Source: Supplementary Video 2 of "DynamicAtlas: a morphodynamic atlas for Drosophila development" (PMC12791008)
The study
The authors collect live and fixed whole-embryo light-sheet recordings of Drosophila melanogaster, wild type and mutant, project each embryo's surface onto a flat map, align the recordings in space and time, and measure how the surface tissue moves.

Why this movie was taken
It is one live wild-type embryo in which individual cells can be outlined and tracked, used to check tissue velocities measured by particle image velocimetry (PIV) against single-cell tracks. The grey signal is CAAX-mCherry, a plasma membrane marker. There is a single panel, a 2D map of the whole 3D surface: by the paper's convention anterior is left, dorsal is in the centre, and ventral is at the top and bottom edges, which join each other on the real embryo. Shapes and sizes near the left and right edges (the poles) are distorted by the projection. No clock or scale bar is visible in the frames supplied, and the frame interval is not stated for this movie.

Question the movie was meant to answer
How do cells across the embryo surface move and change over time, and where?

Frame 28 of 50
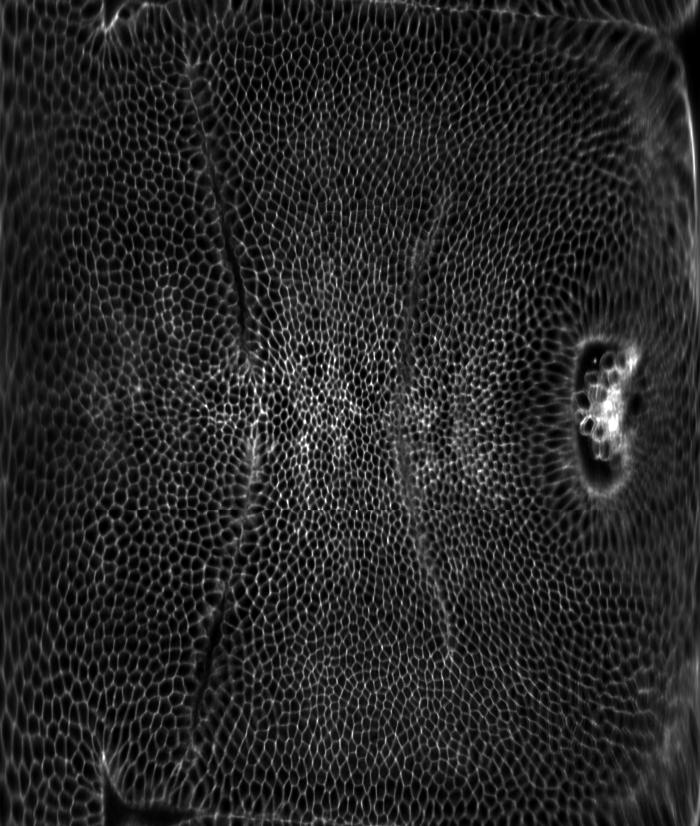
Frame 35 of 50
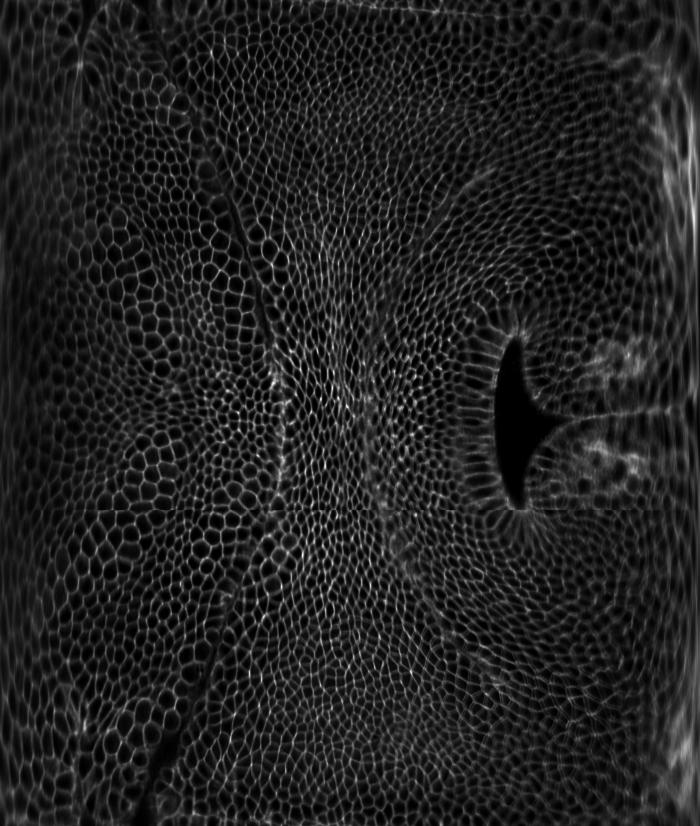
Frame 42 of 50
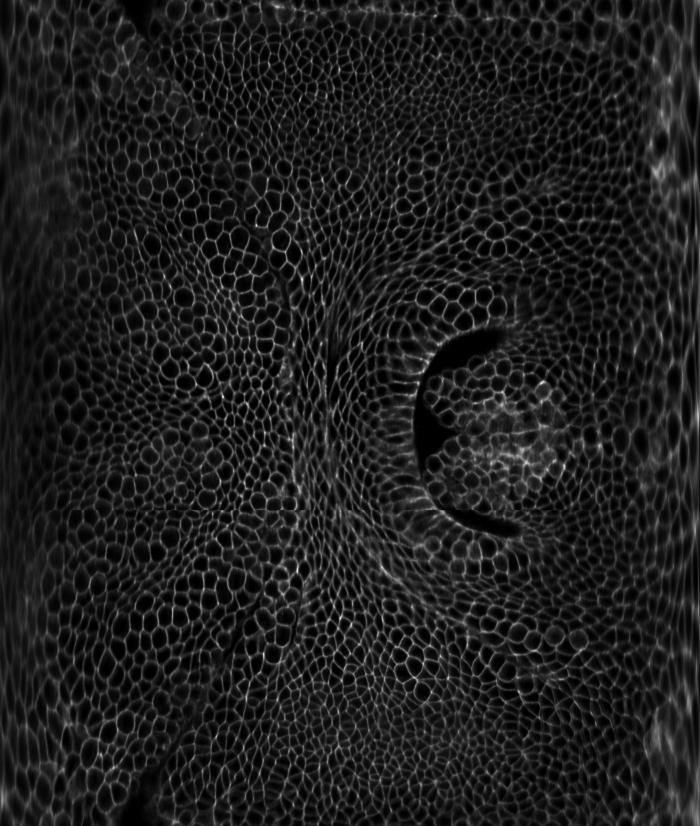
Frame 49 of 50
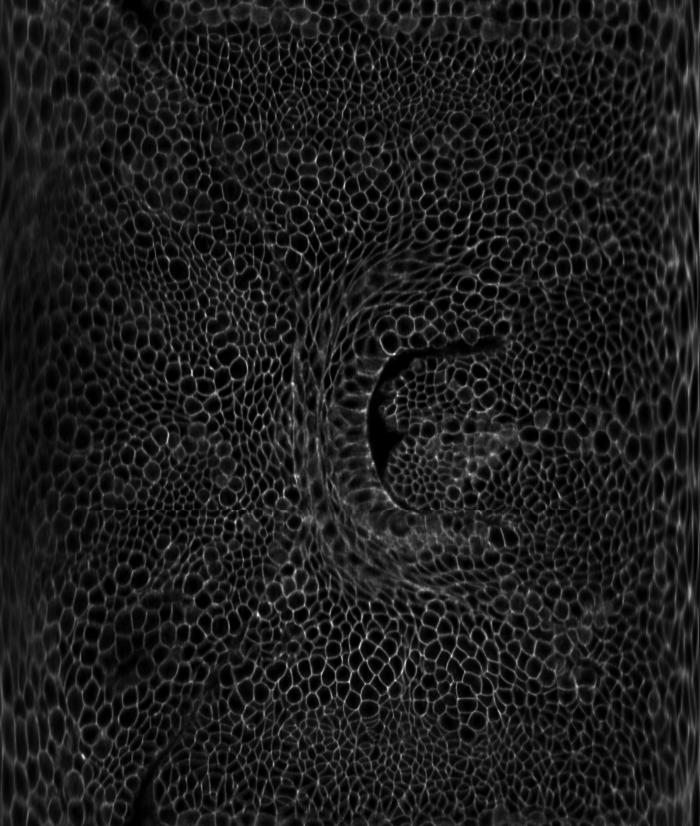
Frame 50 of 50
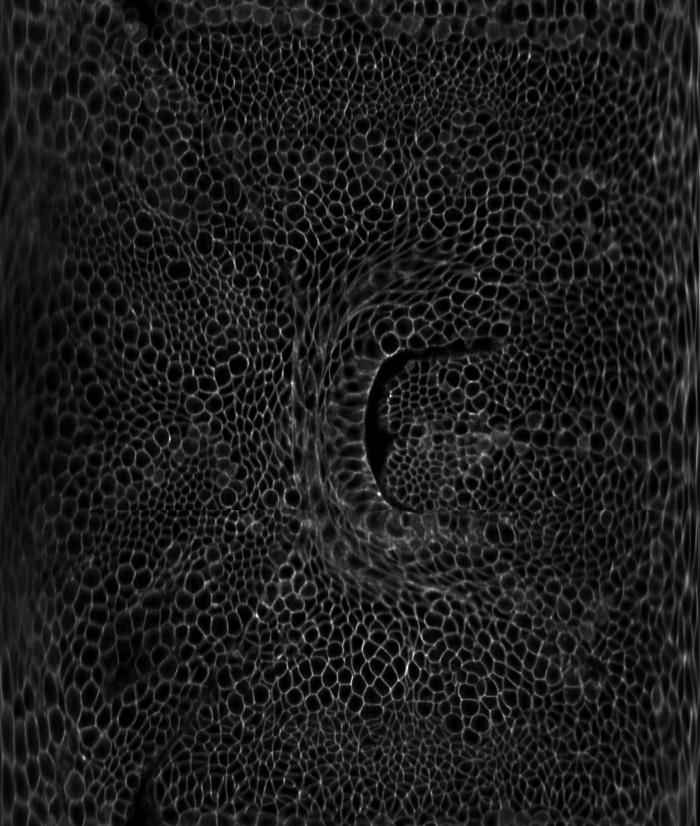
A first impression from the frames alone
Groove closure follows lobe mitosis on each side, so the lopsided groove may be a phase lag between flanks. Seen: the lobe beside the closing limb turns into small post-mitotic cells first (about frames 43-47), and its limb narrows and is covered over the same frames. The other lobe still holds many round cells at frames 44-45 and divides mostly at 45-48. Its limb is wide at frame 44 and much thinner by 47-50. Known: mitotic rounding and the following cell shortening or relaxation can change how epithelia fold. Inference: the asymmetry listed in the summary may come from one side running a few frames late, with division (or a shared clock) helping the lip roll over the groove. A fixed left-right difference or embryo twist is then not needed. The evidence is one embryo and two sides, so this is only a correlation.

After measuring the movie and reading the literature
Lopsided gut groove is not a simple delay
In one fly embryo the groove arm beside the earlier-dividing lobe is covered first, but this coincides with a sideways swing of the whole tissue tip, and the other arm stays partly open after most cells there have divided, so a plain delay between sides does not fit and the cause remains untested.

The decisive tests are missing: there is no string mutant and no second embryo in which both lobes and both groove limbs can be timed. What follows describes one embryo; causes are untested.

Behind the posterior midgut opening, the germband tip forms two lobes, each bordered by a limb of a C-shaped groove. The first reader proposed that division on each side helps close its limb, and that the lopsided groove is a delay between flanks.

The order is real. At frame 44, 11 of 26 lower-lobe cells but 19 of 24 upper-lobe cells are still large; the lower lobe leads in all sixteen measurement settings, by 0.9-3.2 frames. The lower limb falls from 12 px at frame 42 to undetectable at 45; the upper falls from 20 px at 41 to 8 px at 48.

A plain delay does not fit. The limbs already differ (17.5 and 10 px) at frame 38, when 14 of 15 sampled cells are large. The upper limb starts narrowing with 15 of 16 cells large, and remains about 8 px wide at frame 50 with only 5 of 30 large. The best rigid lag leaves 40% of peak width unexplained at the end. Nor is one whole side ahead: the outer lip shows the reverse bias, and other domains no consistent lag.

Tissue tracking gives a better description. Both flanks advance on the tip, but in frames 41-44 the tip itself swings about 8 px toward the lower side. Relative to it, the lower flank gains about 11 px and the upper about 4, which matches the limbs; when the swing stops, the upper flank catches up. This is motion, not cause. The swing overlaps lower-lobe division, so division may contribute.

Two results count against this reading. At frame 38 the notch lies toward the upper lip although the lower limb is narrower, so the early difference needs another cause. Lower-flank tracking is weak, and a fixed seam with about four lost rows crosses that limb, an artefact type the authors name. The width difference persists below the seam, but the exact covering time is uncertain.

A second embryo has equal limbs until about frame 34; a third, in a still, has both limbs open beside largely divided-looking lobes. String mutants reportedly gastrulate normally, this groove unscored. The nearest opened paper models the surrounding primordium as passively deformed. The source paper does not report the asymmetry. New here is only a side-to-side closure order with a tip swing, in one embryo.

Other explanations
1. Lobe division helps closure and the asymmetry is partly a phase lag: 0.15. For: same order on 2/2 sides; relative to the germband the lower lip advances first. Against: early asymmetry, upper narrowing with 15/16 cells large, different rates, upper limb open with 5/30 large; 1 further embryo, a still, with both limbs open beside largely divided-looking lobes, judged by eye; string mutants reported to keep other gastrulation movements (PMC12527948), this groove not scored.
2. Whole-side clock: 0.05. Outer lip reversed; other domains no consistent lag.
3. Outer-lip mitotic rounding pushes into the limb: 0.1. For: round lip cells indent the upper limb. Against: the lip with more round cells closes later.
4. Seam or surface-layer tilt produces the apparent closure: 0.1 as main cause. For: seam on that side only; lower lip seen obliquely. Against: half-width holds below the seam.
5. Fixed left-right difference: 0.1, untestable with one embryo; Video 1 lacks the early imbalance.

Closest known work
Nearest: PMC12478147 (opened, passages): hindgut primordium around the invaginating midgut deforms passively into a keyhole. Same region and forces; its asymmetry is anterior-posterior and it notes no divisions in the early phase. Left as new: a side-to-side order of limb closure with a tip swing, in 1 embryo.
PMC12527948 (opened, passages): mitotic domains buckle neighbouring epithelium in cephalic-furrow mutants; string loss leaves other gastrulation movements unaffected. Same idea that division can shape folds; different site, no bilateral timing.
PMC12791008 (source, opened): domain onset times, not this groove.
Not opened, search openings only: PMC4636290, PMC9262390, PMC11165716.

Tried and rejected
Pure time shift: rejected. Seam as sole cause: rejected below the seam. Tip off-centre toward the lower side from the start: rejected by the notch at f38. Lag in lateral and head domains: none consistent. Threshold .25-.50 for limb masks: same order. Nuclear counts as a division clock in Video 1: too noisy; if anything the upper lobe leads while the lower limb ends narrower. Consistent horizontal shift across the seam: not found. Anatomical left and right not assigned; map handedness unchecked.

